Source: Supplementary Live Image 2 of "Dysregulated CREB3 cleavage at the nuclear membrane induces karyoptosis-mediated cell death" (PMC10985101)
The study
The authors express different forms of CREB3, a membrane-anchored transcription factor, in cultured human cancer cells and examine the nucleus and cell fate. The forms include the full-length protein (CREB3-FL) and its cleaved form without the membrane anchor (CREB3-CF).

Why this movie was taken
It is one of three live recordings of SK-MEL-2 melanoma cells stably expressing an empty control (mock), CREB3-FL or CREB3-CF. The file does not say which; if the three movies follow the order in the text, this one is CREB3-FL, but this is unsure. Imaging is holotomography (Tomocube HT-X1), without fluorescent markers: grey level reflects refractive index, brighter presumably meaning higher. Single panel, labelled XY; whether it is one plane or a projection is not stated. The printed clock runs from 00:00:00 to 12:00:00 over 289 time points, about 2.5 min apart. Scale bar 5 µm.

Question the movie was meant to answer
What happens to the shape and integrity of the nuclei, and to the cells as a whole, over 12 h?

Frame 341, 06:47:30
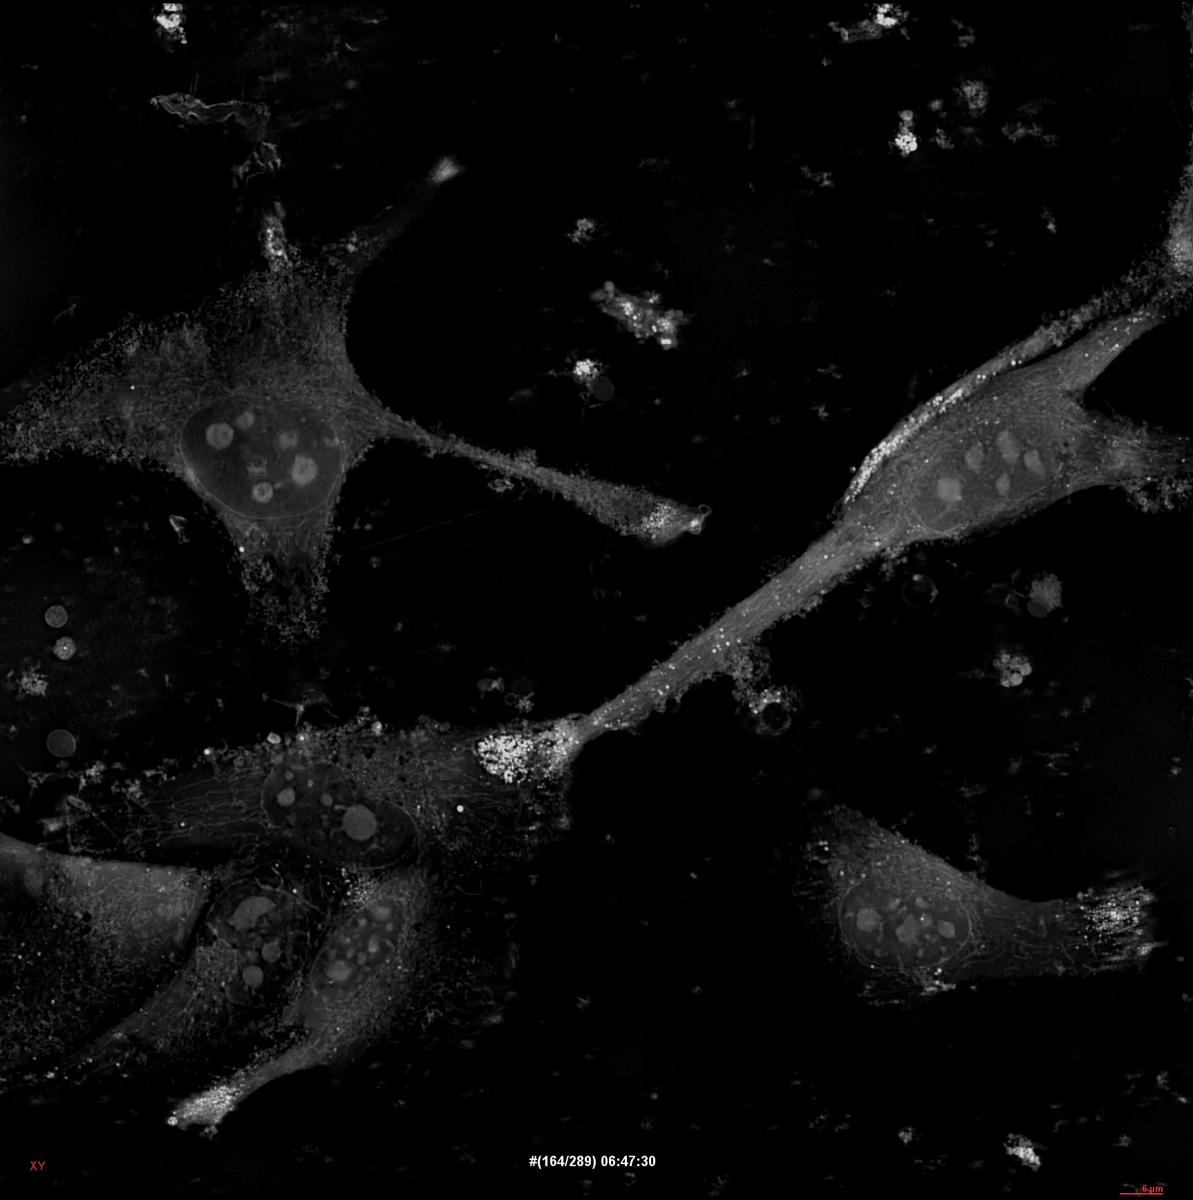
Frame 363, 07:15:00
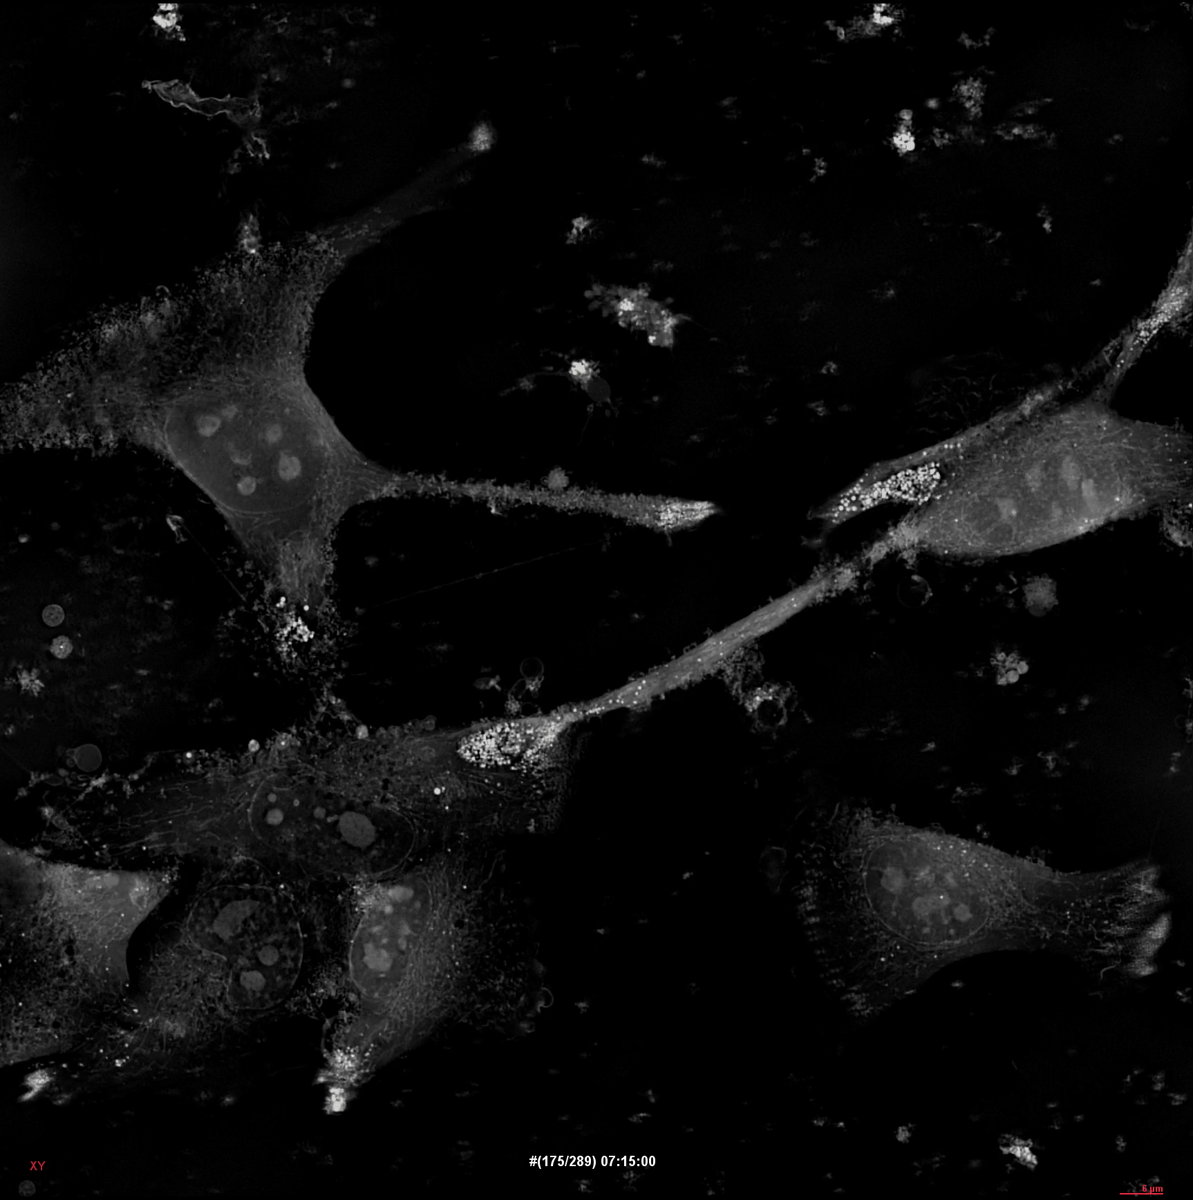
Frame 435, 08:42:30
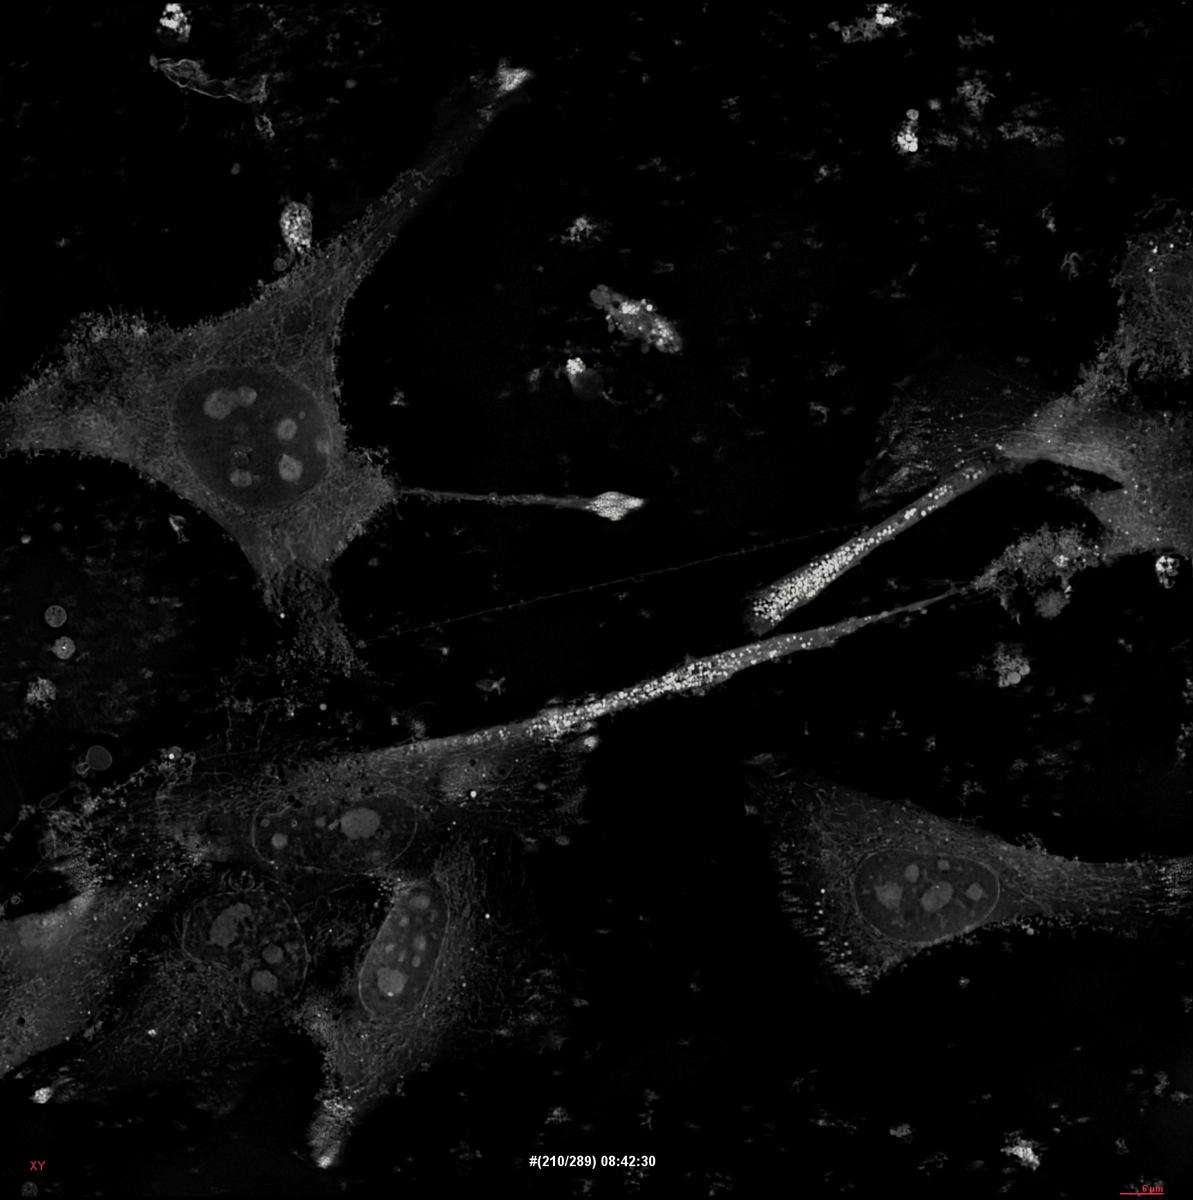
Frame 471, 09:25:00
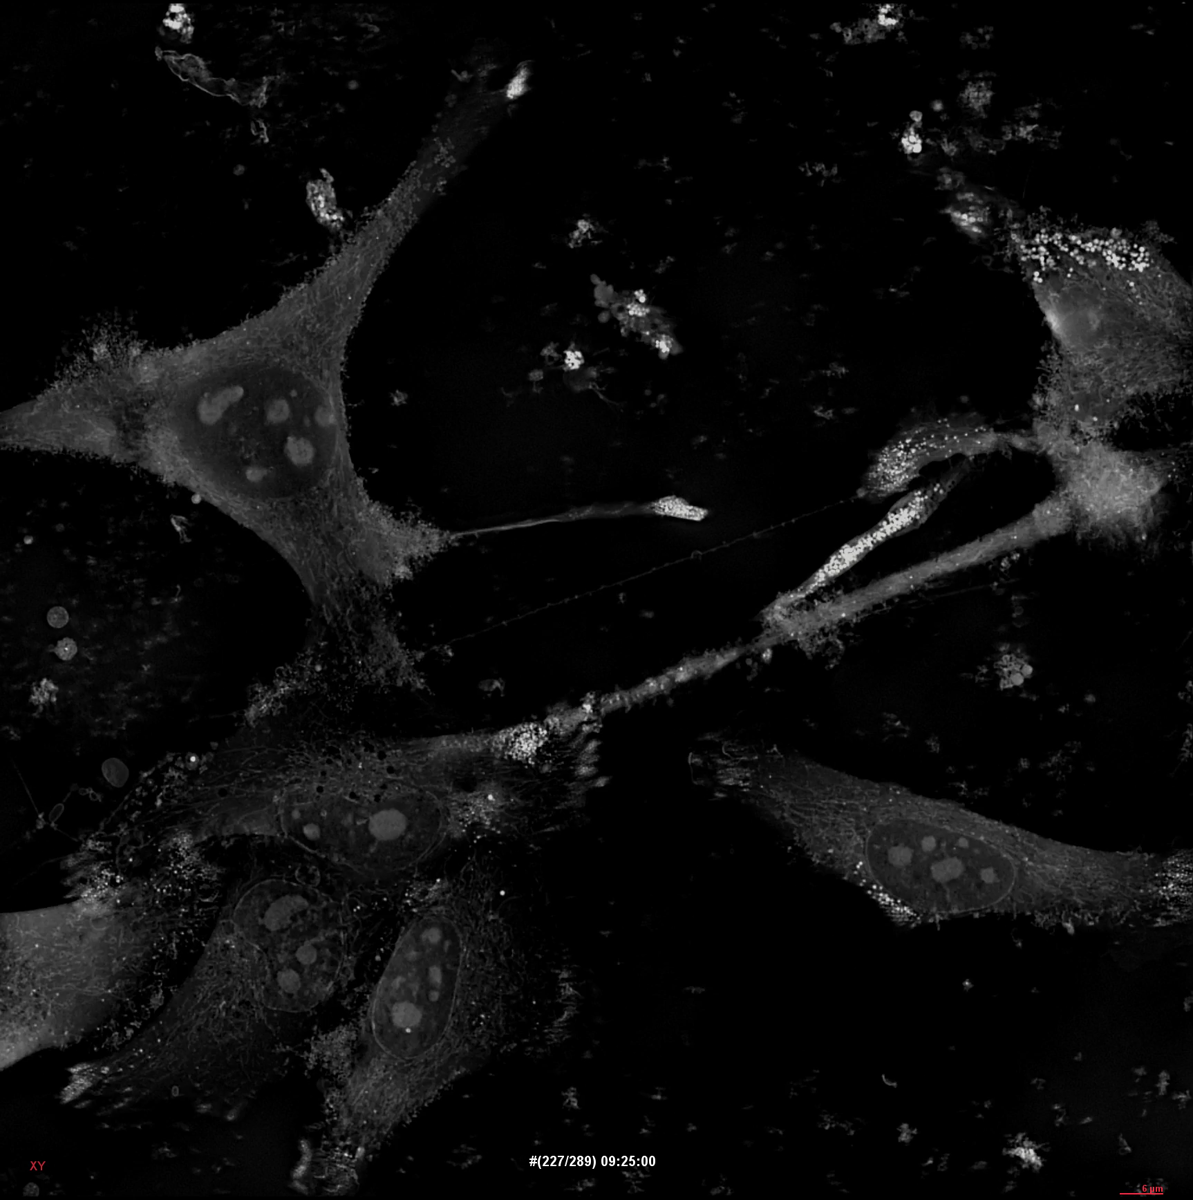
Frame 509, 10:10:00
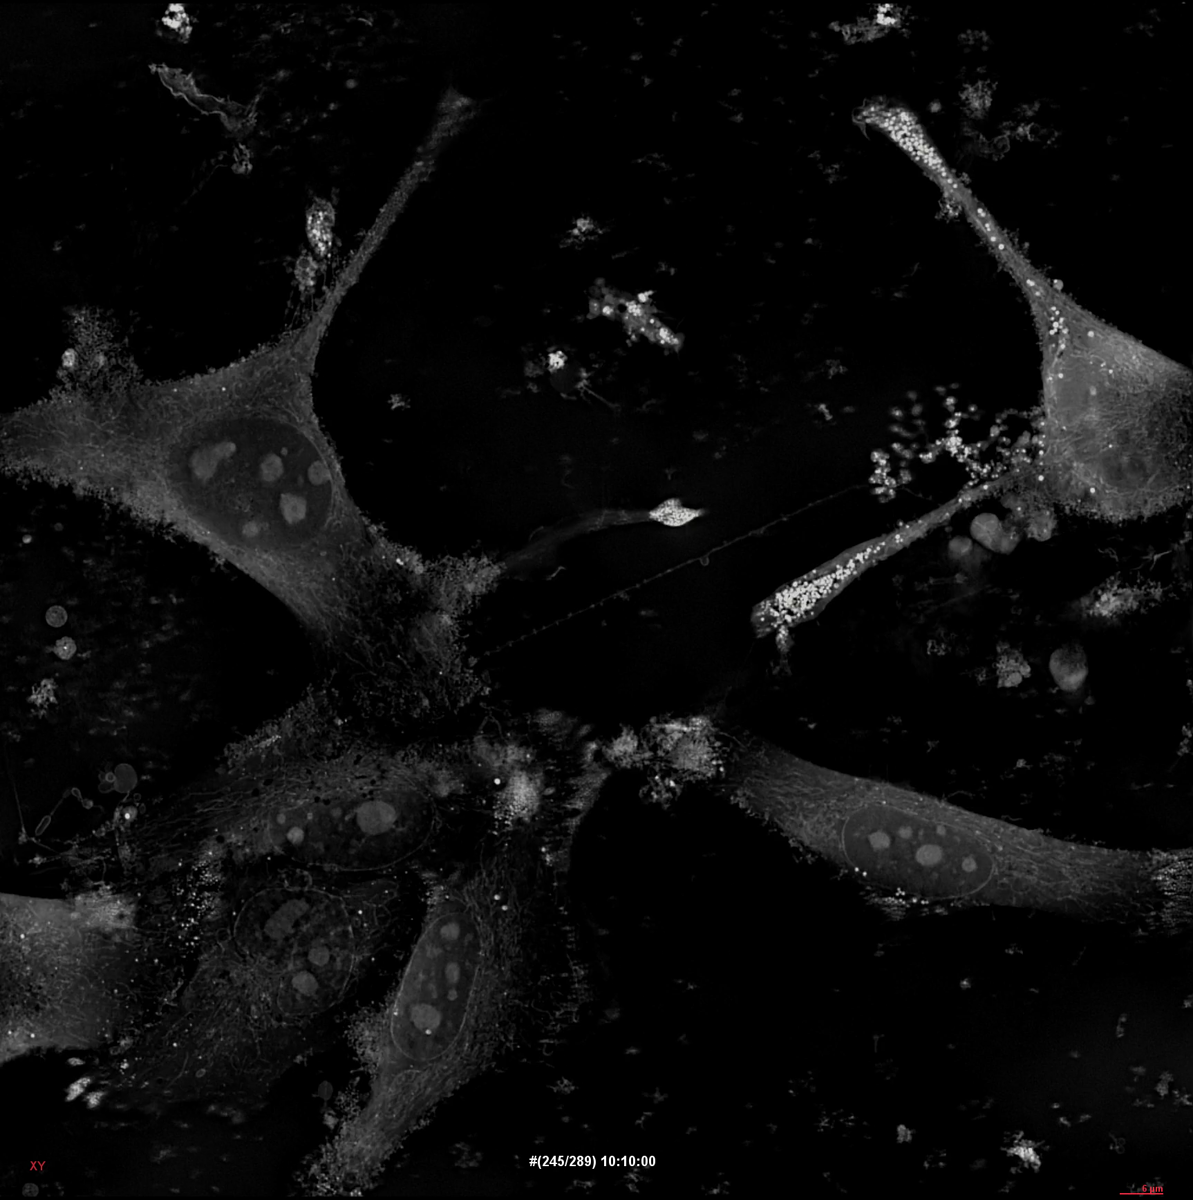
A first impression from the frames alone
A strand losing its cell contact regrows, and a granule bolus travels out along it and back. After the central cell's rear parts from the strand at about 07:30-07:42, the strand does not simply collapse. Granules clustered at its base enter the shaft (frames 376-428), form a dense segment farther out by frame 445, then are back near the base by frames 462-471, and the bridge parts by 479. The strand had looked like the central cell's tail but ends up behaving like the lower-left cell's process. One possibility is that a severed tail fused with, or was taken over by, its neighbour; a simpler one is that two overlapping processes were always present. Return of the granules as a group suggests bulk contractile flow or a coordinated switch in motor direction rather than independent vesicle runs.

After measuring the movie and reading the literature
Granules travel along a cell's tail and back
In one melanoma cell, a cluster of granules slid about 35-40 µm along its long thin tail towards the cell and then back again as the cell rounded up, after which the tail broke into beads; the cause is untested.

Two limits come first. The idea that rounding drives the granules away from the body failed: the lower cell's tail granules moved towards its body, and three mock tails showed no run beyond about 40 pixels. And unbroken contact between tail and body could not be shown in frames 392-408, about 20 minutes; only a row of debris or beads lies there.

The movement itself is real, in one tail. After the central cell's ribbon-like tail parts from its body (frames 381-388), a dense granule group travels from x 500 at frame 413 to x 800 at frame 450 in 45 minutes, and is back at 527 by frame 471, in 25 minutes. Static debris moves no more than 5 pixels and stays sharp, and neighbouring processes make no such trip. Before this, at 373-390, part of the cluster moved the other way over the lower-left cell, which the first reader missed.

The strand most likely belongs to the central cell. Early in the movie it is plainly that cell's tail, with its bright end lying on the lower-left cell. Its middle stretch never vanishes: line contrast stays above control throughout 413-431. A thick strand enters the central body at 458 and 467-471. At 473-479, as this cell has rounded, the strand and a second process of the same cell bead almost together. Thinning, cutting or beading of at least one process accompanied rounding in 5 of 5 cells looked at, including mock. This makes take-over by the neighbour unlikely, but a true cut and rejoining is not excluded.

The cause of the group movement is open. The turn at 450-452 falls during the body's rounding, but the body-area measure starts rising at 446, was already high at 421, and correlates only weakly with the granule step (r = -0.46). Surface debris sets off leftward at about 440, ten minutes before the granules turn, so the two do not reverse together; after 450 both move left. Contraction of the tail fits, and motor transport remains possible. Mitosis is likely from the later blebbing and respreading bodies, but no chromosomes are marked.

The source paper uses these movies only for nuclear rupture. Severing of tethers during mitotic rounding is published. What is left is one unmarked example of a granule group running up a thinned tail and back, of modest interest.

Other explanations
1) Tail truly cut, then rejoined to its owner (0.15). For: no link above control at 396-408, only a row of debris or beads; thick continuity later. Against: one displayed plane of a 3D tomogram, and the link also flickers at 454-464, so out-of-plane passage is enough.
2) Two overlapping processes or take-over by the lower-left cell (0.12). For: the strand runs along that cell's edge at 410-450. Against: a gap to that cell's edge at 458, granular debris left lying on it after 475, early continuity with the central body.
3) Motor-driven group reversal (outward leg 0.3, return 0.2). For: granules and surface debris move oppositely in 440-450 and do not turn together. Against: after 450 both move left. Single granules cannot be followed at 2.5 min.
4) Drift or focus: excluded for the displacement, likely for the flicker of the link.
5) CREB3-FL effect: not supported; beading also occurs in mock, but no two-way run was seen there, so this is not excluded for the run itself.

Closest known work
NEAREST OPENED: PMC7614879 (passages): retraction fibres persist in mitosis and guide respreading; Ras-V12 contractility severs them during rounding. Same: tethers cut as a cell rounds. Differs: MCF10A retraction fibres; no two-way granule run in the passages read.
PMC7619237 (passages): highly elongated cells in 2D retract strongly into a sphere in mitosis. Same: long processes at mitotic rounding. Differs: endothelial cells; no granule reversal along a tail in the passages read.
PMC10718147, PMC11473597 (abstracts only): trailing fibres carry contents and break. PMC11706780 (abstract only): membrane pearling in axons.
Left as new: only one example of a granule group going up a thinned tail and back. Searches for rejoined tails or oscillating flow gave no match, which is a limited search.

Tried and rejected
First kymograph line missed the strand; redone. Threshold front position too noisy. The central cell's change at 373-385 was first taken for mitosis; a nucleolus visible at 391-411 ruled that out. 'Rounding pushes granules outwards' was tested on four other tails and dropped. Shared reversal of debris and granules was tested and not supported. Debris tracking fails after 456; the later leftward position (~780 at 467) is by eye only.

